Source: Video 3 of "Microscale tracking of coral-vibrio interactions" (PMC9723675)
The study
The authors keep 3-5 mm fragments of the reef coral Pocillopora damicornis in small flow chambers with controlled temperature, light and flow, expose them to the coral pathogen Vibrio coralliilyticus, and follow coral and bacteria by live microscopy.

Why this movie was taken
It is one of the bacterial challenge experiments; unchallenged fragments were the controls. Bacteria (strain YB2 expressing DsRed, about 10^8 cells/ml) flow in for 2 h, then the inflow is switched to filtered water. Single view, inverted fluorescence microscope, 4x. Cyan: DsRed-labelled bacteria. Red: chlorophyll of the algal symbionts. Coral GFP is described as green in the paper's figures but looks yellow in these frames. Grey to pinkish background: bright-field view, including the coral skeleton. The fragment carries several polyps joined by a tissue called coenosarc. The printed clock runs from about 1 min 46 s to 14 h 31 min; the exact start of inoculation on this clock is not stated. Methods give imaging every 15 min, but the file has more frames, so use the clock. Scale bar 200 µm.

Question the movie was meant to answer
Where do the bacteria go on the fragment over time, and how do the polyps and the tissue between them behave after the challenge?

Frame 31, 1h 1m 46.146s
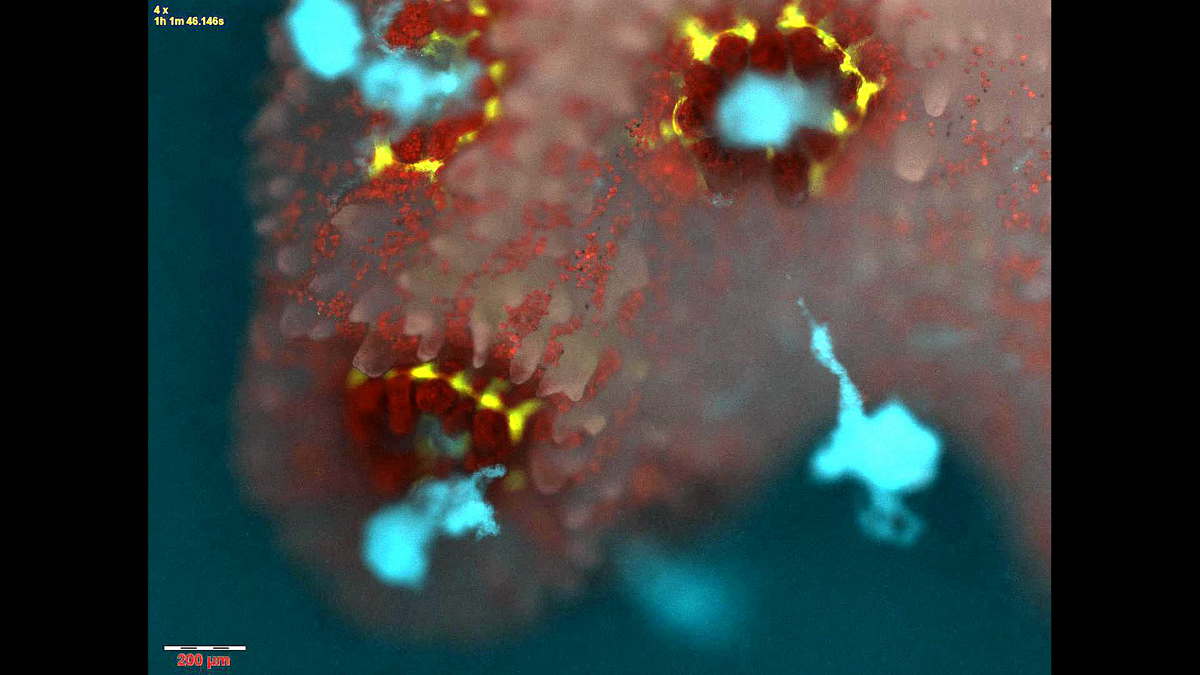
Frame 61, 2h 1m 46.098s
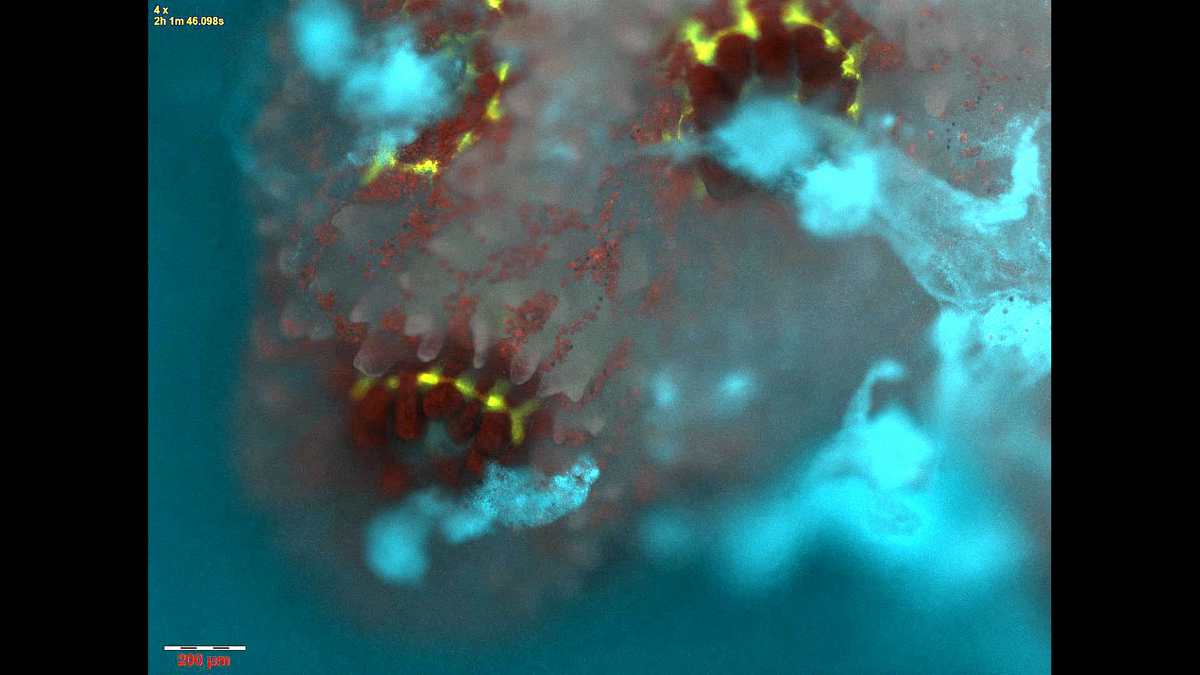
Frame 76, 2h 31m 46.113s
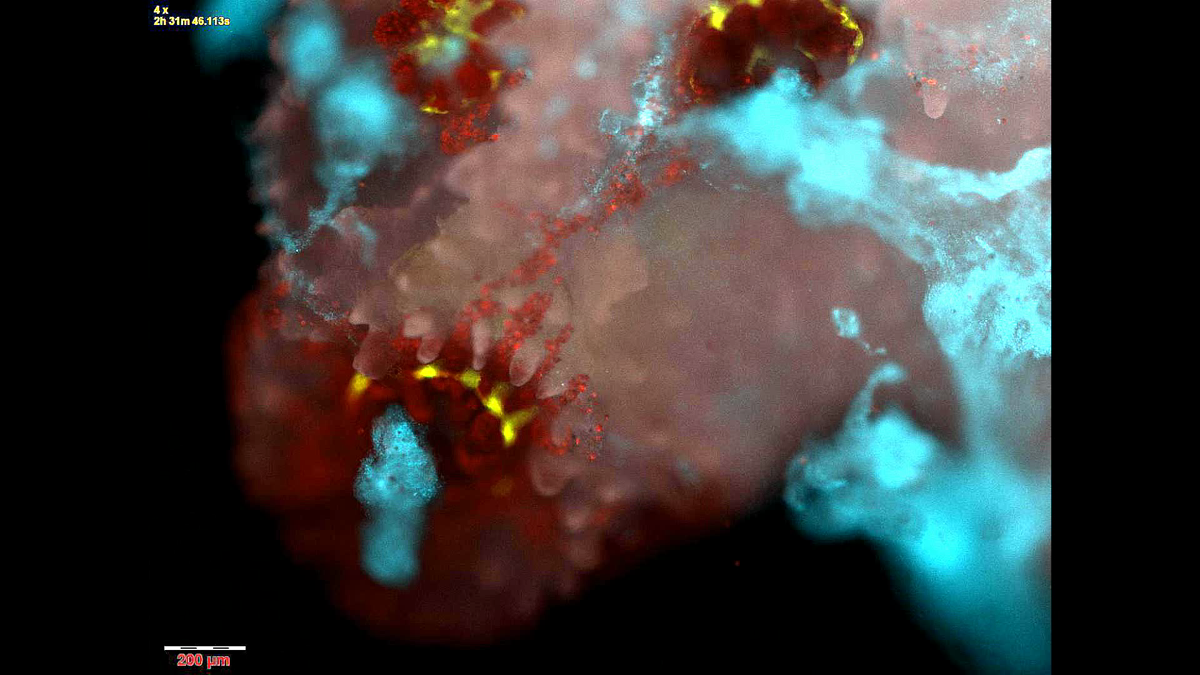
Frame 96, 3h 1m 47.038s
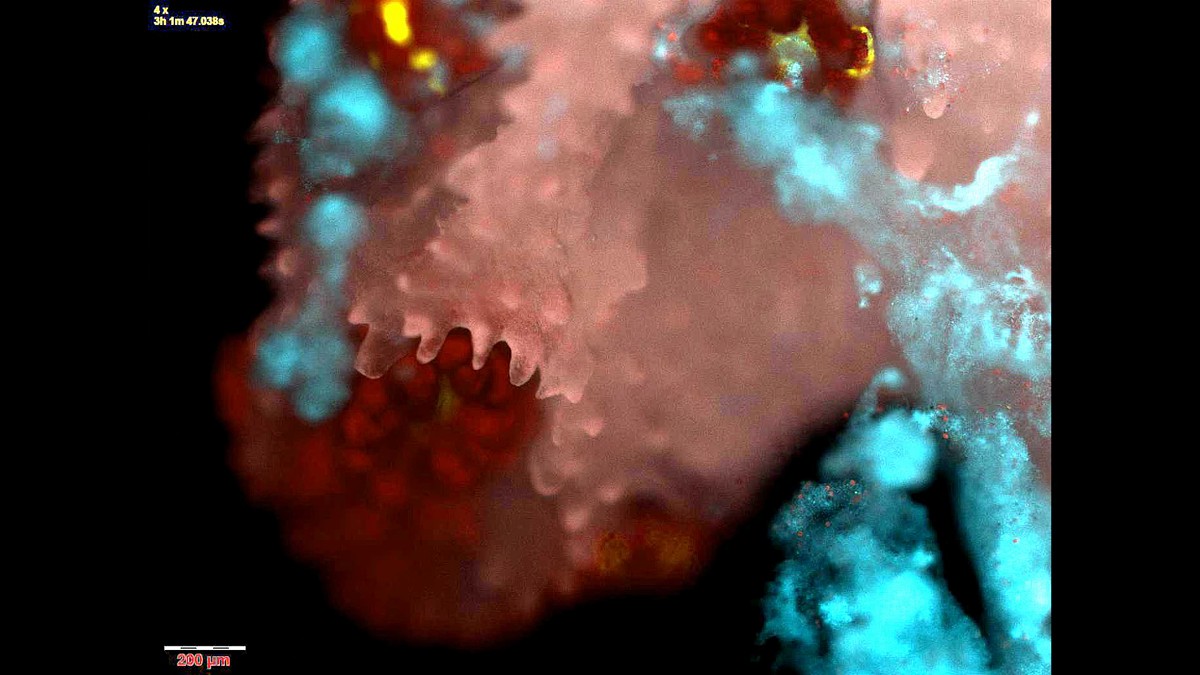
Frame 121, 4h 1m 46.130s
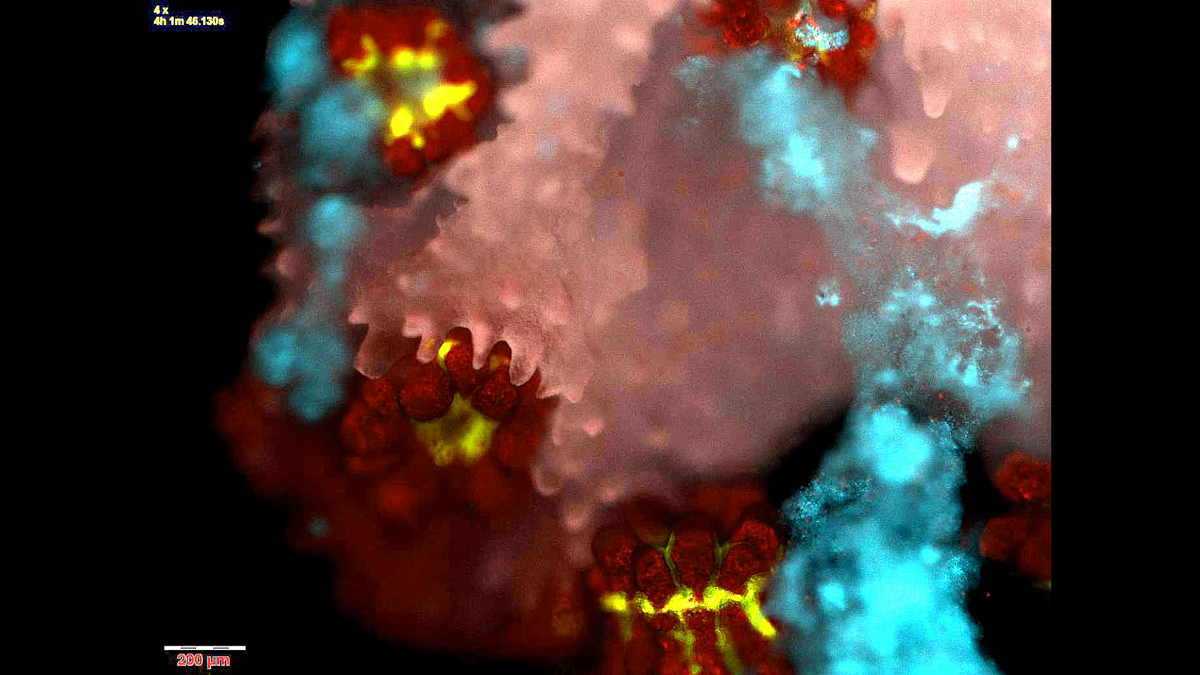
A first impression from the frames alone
The connecting tissue disappears within about 45 min, as free bacteria wash out and without a dense DsRed layer on it. Between 2 h 16 min and 3 h the algae-bearing sheet vanishes and spines stand bare in sharp focus, while dense DsRed stays in mucus-like material elsewhere. The polyps, which held the densest bacteria, outlast the tissue with the fewest visible bacteria. A diffusible bacterial product, the coral's own withdrawal of tissue as in bail-out, or a response to the inflow switch could each explain this. The coincidence with washout is notable but comes from one fragment.

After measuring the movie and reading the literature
Coral's connecting tissue tears soon after bacterial challenge
In this coral fragment the tissue joining the polyps tears and draws back within about 30 minutes, just after the added bacteria are flushed away; the paper already reports the tearing, and whether the flush has anything to do with it cannot be told, because both damaged fragments filmed got bacteria on the same two-hour schedule.

What cannot be tested comes first. No movie has a sham inflow switch with a changed inoculation time, a cell-free arm, or imaging faster than every 15 min. Why the tissue tears, and whether washout matters, is therefore not answered here.

What is seen is one tearing event in one fragment. The 442 frames are 59 images 15 min apart. At 2h16 the algae-bearing sheet between the polyps is mostly in place; at 2h31 it is drawn into strands; at 2h46 the skeleton is bare. The share of the box far from any alga was 9-15% until 2h01, then 21, 46 and 73%, and 22, 55 and 88% with bright bacteria masked. Free bacteria cleared from the background between 2h01 and 2h16. No uniform bacterial layer covered the sheet, but patches and strands did lie on it and along its torn edges. Because a similar pattern was present before tearing, I draw nothing from it about cause.

Across the other movies, the unchallenged fragment kept its tissue and the asymptomatic one went through the same washout apparently intact (masked measure noisy). The lesion fragment lost tissue in two steps. Three of four boxes, on the lesion side, began thinning before washout. The fourth, away from the lesion, stayed intact until 2h16 and was gone by 2h46. So lesion-free coenosarc failed at washout time in 2 of 2 symptomatic movies. That went against my first reading, and I have lowered it.

The likeliest account is still a shared schedule: a 2 h inoculation and a tissue response at 2-3 h. A companion study with the same inoculation saw coenosarc lesions at about 200 or 300 min, and 14 of 39 fragments here never tore after the same switch. The agent is open. Metalloprotease peaks during inoculation, but does so in an asymptomatic fragment too. Supernatant alone degrades coenosarc in another coral, and stretching and severing is also how bail-out begins.

The source paper reports the event itself: lysis within 3 h, 25 of 39 fragments with tearing, no accumulation on the coenosarc away from lesions, and this fragment at 2.5 h in Fig. 1C. What remains is the timing with washout, confounded by design and worth only a control with a different inoculation length.

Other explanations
Probabilities overlap; contributions are not exclusive.
1. The switch itself (shear, salinity, temperature) as trigger in primed tissue: about 0.12. For: timing in 2 of 2 symptomatic movies (lesion-free areas). Against: Video 2 intact; 14 of 39 V. coralliilyticus fragments and 2 of 2 V. fischeri fragments reported without pathology after the same switch; later lesions in PMC6462045. It is not sufficient; as a trigger it is untested.
2. Host withdrawal as in early bail-out: about 0.35 as contributor. For: strand formation, later detached polyps, 23 of 25 symptomatic fragments with bail-out in paper Fig. 2, retraction-stretching-severing under salinity in PMC4785229. Against: most polyps in symptomatic fragments die.
3. Diffusible bacterial product: about 0.3 as main cause. For: MMP peaks during inoculation in 6 of 6 symptomatic panels; Vibrio supernatants degrade coenosarc in another coral, PMC2637982. Against: the asymptomatic fragment has the same early MMP peak (Supp. Fig. 3); the authors note MMP alone was insufficient.
4. Bacteria within coenosarc canals: about 0.25 as contributor; not resolvable at 4x.
5. Imaging artefact for the loss: about 0.03; bare skeleton persists to the end.

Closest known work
PMC9723675 (source, opened): the same event in the same fragment. Left over: only the closeness to washout, which is confounded with the fixed schedule.
PMC6462045 (nearest other paper, opened at passages): same system, 2 h inoculation, coenosarc lesions in all symptomatic fragments, starting around polyps, at about 200 or 300 min; leaves open whether coenosarc is targeted or thinner; suggests bail-out. Differs in later timing.
PMC4785229 (opened at passages): salinity bail-out, coenosarc stretching, thinning, severing.
PMC2637982 (opened at passages): Vibrio supernatants degrade coenosarc of Acropora juveniles, blocked by EDTA.
PMC5580424 (opened at passages): thermal bail-out.
PMC10433994, PMC5910561: abstracts only.

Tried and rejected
My first draft said Video 4's loss began before washout and so spoke against the timing. With DsRed masked and four boxes this holds only on the lesion side (3 of 4 boxes); the distant box goes with washout. Claim withdrawn.
Fixed-threshold slow loss from 1 h: rejected as mostly veil/scaling, since the polyp box fell in parallel. Cyan at torn edges as evidence of attack: not kept, since a similar gradient is present before tearing. Kinetics finer than 15 min: impossible.

